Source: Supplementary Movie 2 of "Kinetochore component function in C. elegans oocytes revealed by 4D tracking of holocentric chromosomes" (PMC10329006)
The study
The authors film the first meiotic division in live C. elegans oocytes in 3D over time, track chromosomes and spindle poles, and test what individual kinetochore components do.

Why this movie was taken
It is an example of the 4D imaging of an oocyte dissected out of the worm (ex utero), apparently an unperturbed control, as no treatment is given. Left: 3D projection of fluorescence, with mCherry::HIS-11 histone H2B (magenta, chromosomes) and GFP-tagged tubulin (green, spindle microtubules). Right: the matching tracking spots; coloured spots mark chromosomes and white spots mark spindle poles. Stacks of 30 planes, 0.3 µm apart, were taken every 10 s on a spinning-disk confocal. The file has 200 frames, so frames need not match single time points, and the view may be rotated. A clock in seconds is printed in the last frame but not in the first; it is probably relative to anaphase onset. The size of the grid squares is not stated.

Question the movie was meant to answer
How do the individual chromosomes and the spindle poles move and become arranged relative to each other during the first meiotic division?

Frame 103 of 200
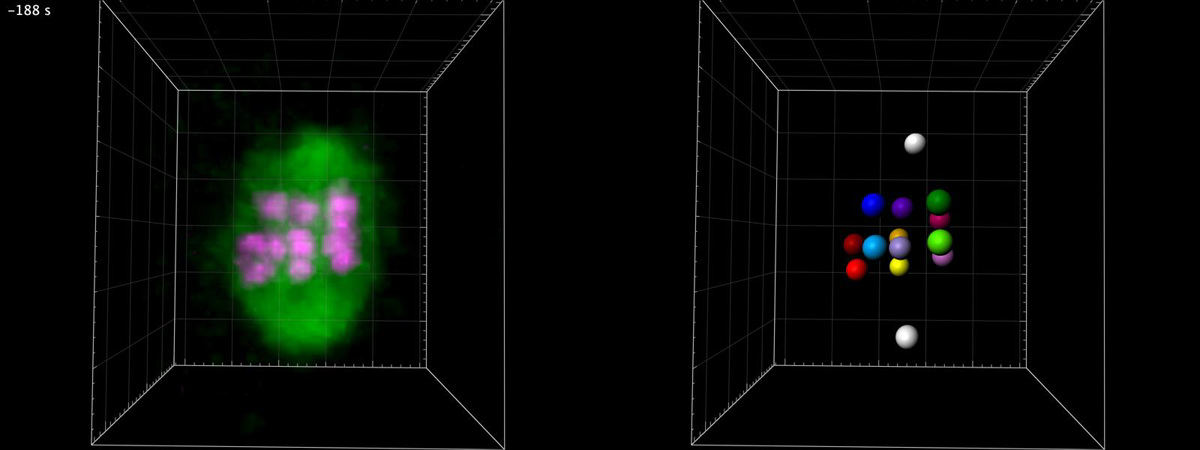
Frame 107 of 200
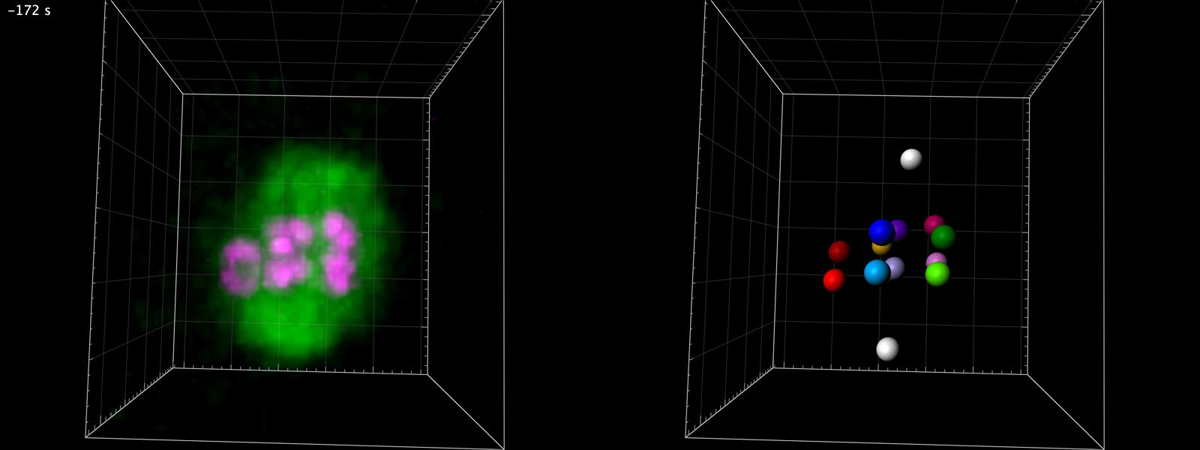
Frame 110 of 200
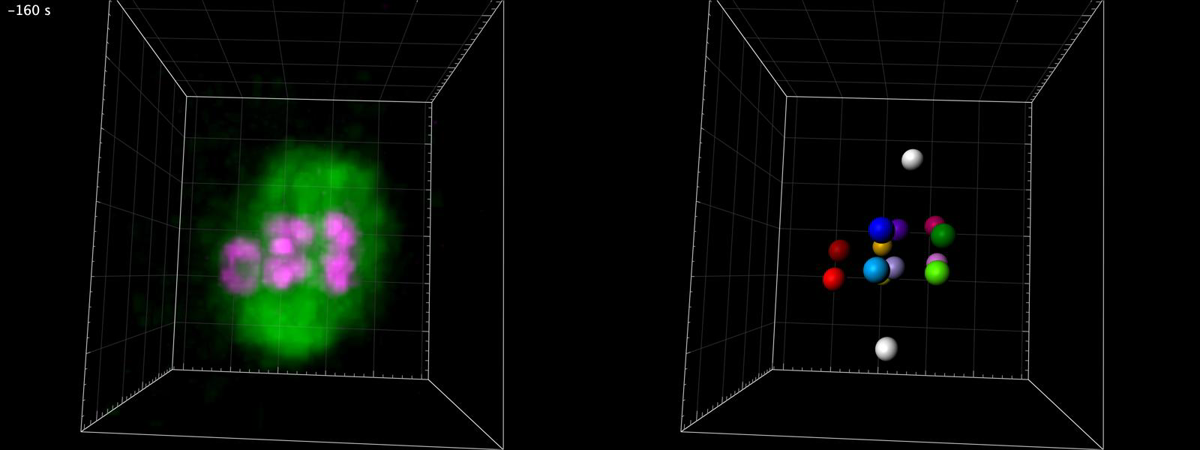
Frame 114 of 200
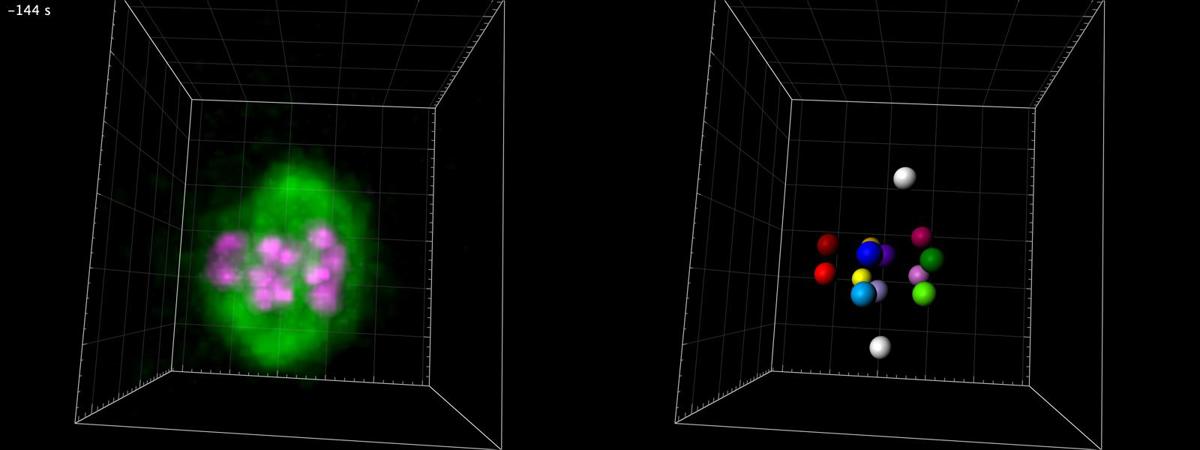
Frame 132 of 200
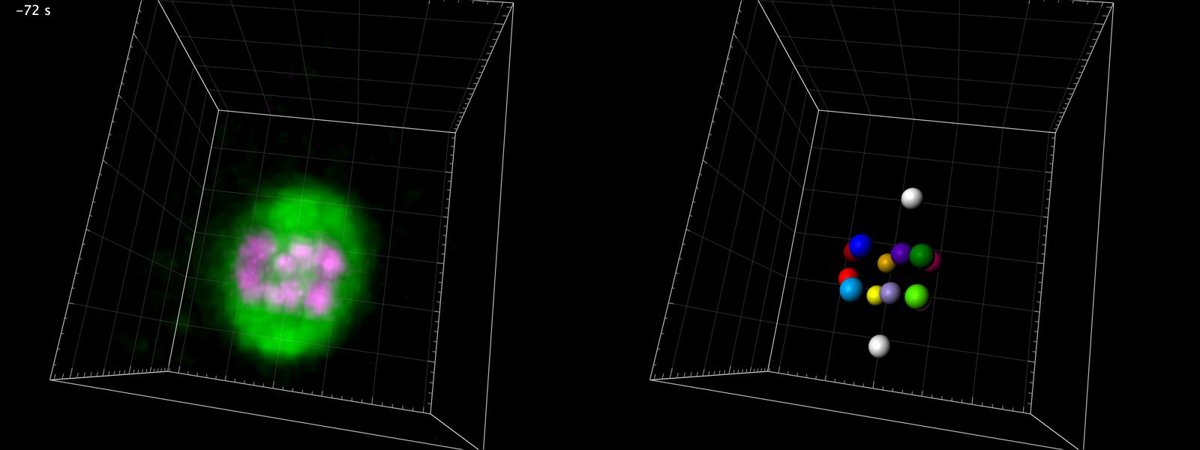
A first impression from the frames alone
The off-centre bivalent swings across the equator before it settles. The notes treat this bivalent as congressing. Measured along the pole axis against the other bivalents, its midpoint instead changes side. Approximate 2D readings, as a share of pole distance, are 13% toward one pole at -172 s, near level at -144 s, about 6% toward the same pole at -120 s, about 12% toward the opposite pole at -96 s, and level again by -76 s. At -96 s its histone signal also sits clearly above the plate, so this is not only a spot-tracking effect. A depth tilt is a weak explanation because front and rear bivalents shift together by a similar amount while this one goes the other way. Its homolog gap also looks slightly longer at -96 s (about 20 against 17 image units). Overshoot of one bivalent would suggest an active, alternating force balance on holocentric chromosomes rather than slow sliding to the middle. Distortion from motion during a z-stack remains possible.

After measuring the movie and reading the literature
One chromosome pair joins plate, perhaps slightly overshooting
In one worm egg, one chromosome pair that begins about 0.7-0.95 µm off the spindle's middle moves to the middle; it also crosses by about 0.3 µm for two time points, which is suggestive but not proven, and lies within the spread the authors published.

First, what could not be tested. Whether other oocytes do this cannot be checked: of two other movies, one shows no poles and the other shows a small spindle turning end-on. The return after the crossing is weakly measured because one homolog is hidden. No experiment here tests a force.

Six bivalents gather at the spindle middle before anaphase. The first reader proposed that one at the flank (red spots) swings across the equator and back through alternating active forces. The claim concerns 1 of 6 bivalents in 1 oocyte, about eight real time points, and two readings beyond the equator.

Because camera and spindle both turn, I rebuilt 3D positions from the drawn box and sphere sizes, checked on the static rotating segment (about 0.2 µm for well-visible spots). The red bivalent starts 0.7-0.95 µm off the equator, then moves in: -0.17, -0.29, +0.19, +0.35 µm by -96 s, and about -0.1 µm afterwards. The approach is clear and the histone signal follows it. The crossing is 5.5% of pole distance, not 12%.

Is the overshoot real? One reading scatters by 0.20-0.26 µm, so the two-stack mean of +0.27 µm is about 1.5-1.9 standard errors from zero: suggestive, not established. Red has the largest range of the six and stays positive against the others and their depth trend, which speaks for it. But 3 of 6 bivalents cross by more than 0.2 µm on both sides, so crossing itself is ordinary.

The reader called tilt a weak explanation. The spindle does tilt, about 29 degrees at -96 s, and this accounts for the front neighbour's opposite shift (-0.99 µm in the image plane, -0.02 µm in 3D). Tilt does not create red's reading, since red is at mid-depth, and a linear depth shear does not remove it.

The paper plots this quantity for every bivalent, with ex utero controls spread about ±1 µm (Fig. 2e; control panels repeated in Fig. 3c, Supplementary Figs 2g and 5d), and concludes there is no oscillation, although its oscillation plot is in utero only. Oscillation on monopolar spindles and opposing forces before anaphase were already described (PMC4481507).

Conclusion (inference): late congression of one bivalent, with a possible single overshoot of about 0.3 µm. An alternating force balance is not supported. The authors' coordinates for all control oocytes could settle it.

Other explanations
1. Genuine single small overshoot, about 22%. For: two consecutive stacks, histone agrees, 1.5-1.9 SE from zero, not removed by tilt correction. Against: one bivalent, weakly measured return because a homolog is hidden, no second cycle, no second oocyte.
2. Distortion from rotation or motion during the stack, about 10%. For: tilt changes during the interval; the other five spread from -0.80 to +0.96 µm at -96 s with a depth slope of -0.33. Against: purple/lavender, at nearly the same depth, stays near zero while red is +0.35; removing the depth trend leaves +0.27 and +0.48 µm. Motion that differs laterally within a stack is untested.
3. Mis-tracked or swapped spots, about 2%. Against: spots match histone lobes.
4. Sustained oscillation, about 1%: no second cycle seen.

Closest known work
PMC10329006 (opened): the same measurement in the same kind of oocyte; concludes no oscillation from population plots. What is left: a possible single overshoot of one bivalent, not singled out there.
PMC4481507 (opened): bivalents on monopolar C. elegans oocyte spindles move out, oscillate, then move in; opposing plus-end and minus-end forces before anaphase. Same force idea; differs in being monopolar.
PMC7787666 (opened): distance and angle of bivalents at 80 s before metaphase I; no overshoot trajectories in the passages read.
PMC2615114 (title and abstract only): oscillating achiasmate homologs in Drosophila oocytes.

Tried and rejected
2D readings: rejected because camera and spindle axis tilt. First 3D pass: wrong red-pair depths at -138 and -124 s from a crop error, fixed in a check. Antiphase swing of the blue neighbour: tilt effect. Movie 1 by eye: tilt unknown, spots too small. Low-confidence values: hidden spots (yellow/orange, crimson/pink, red after -90 s). Within-stack repeats show only rendering and fitting error, not the authors' spotting error.

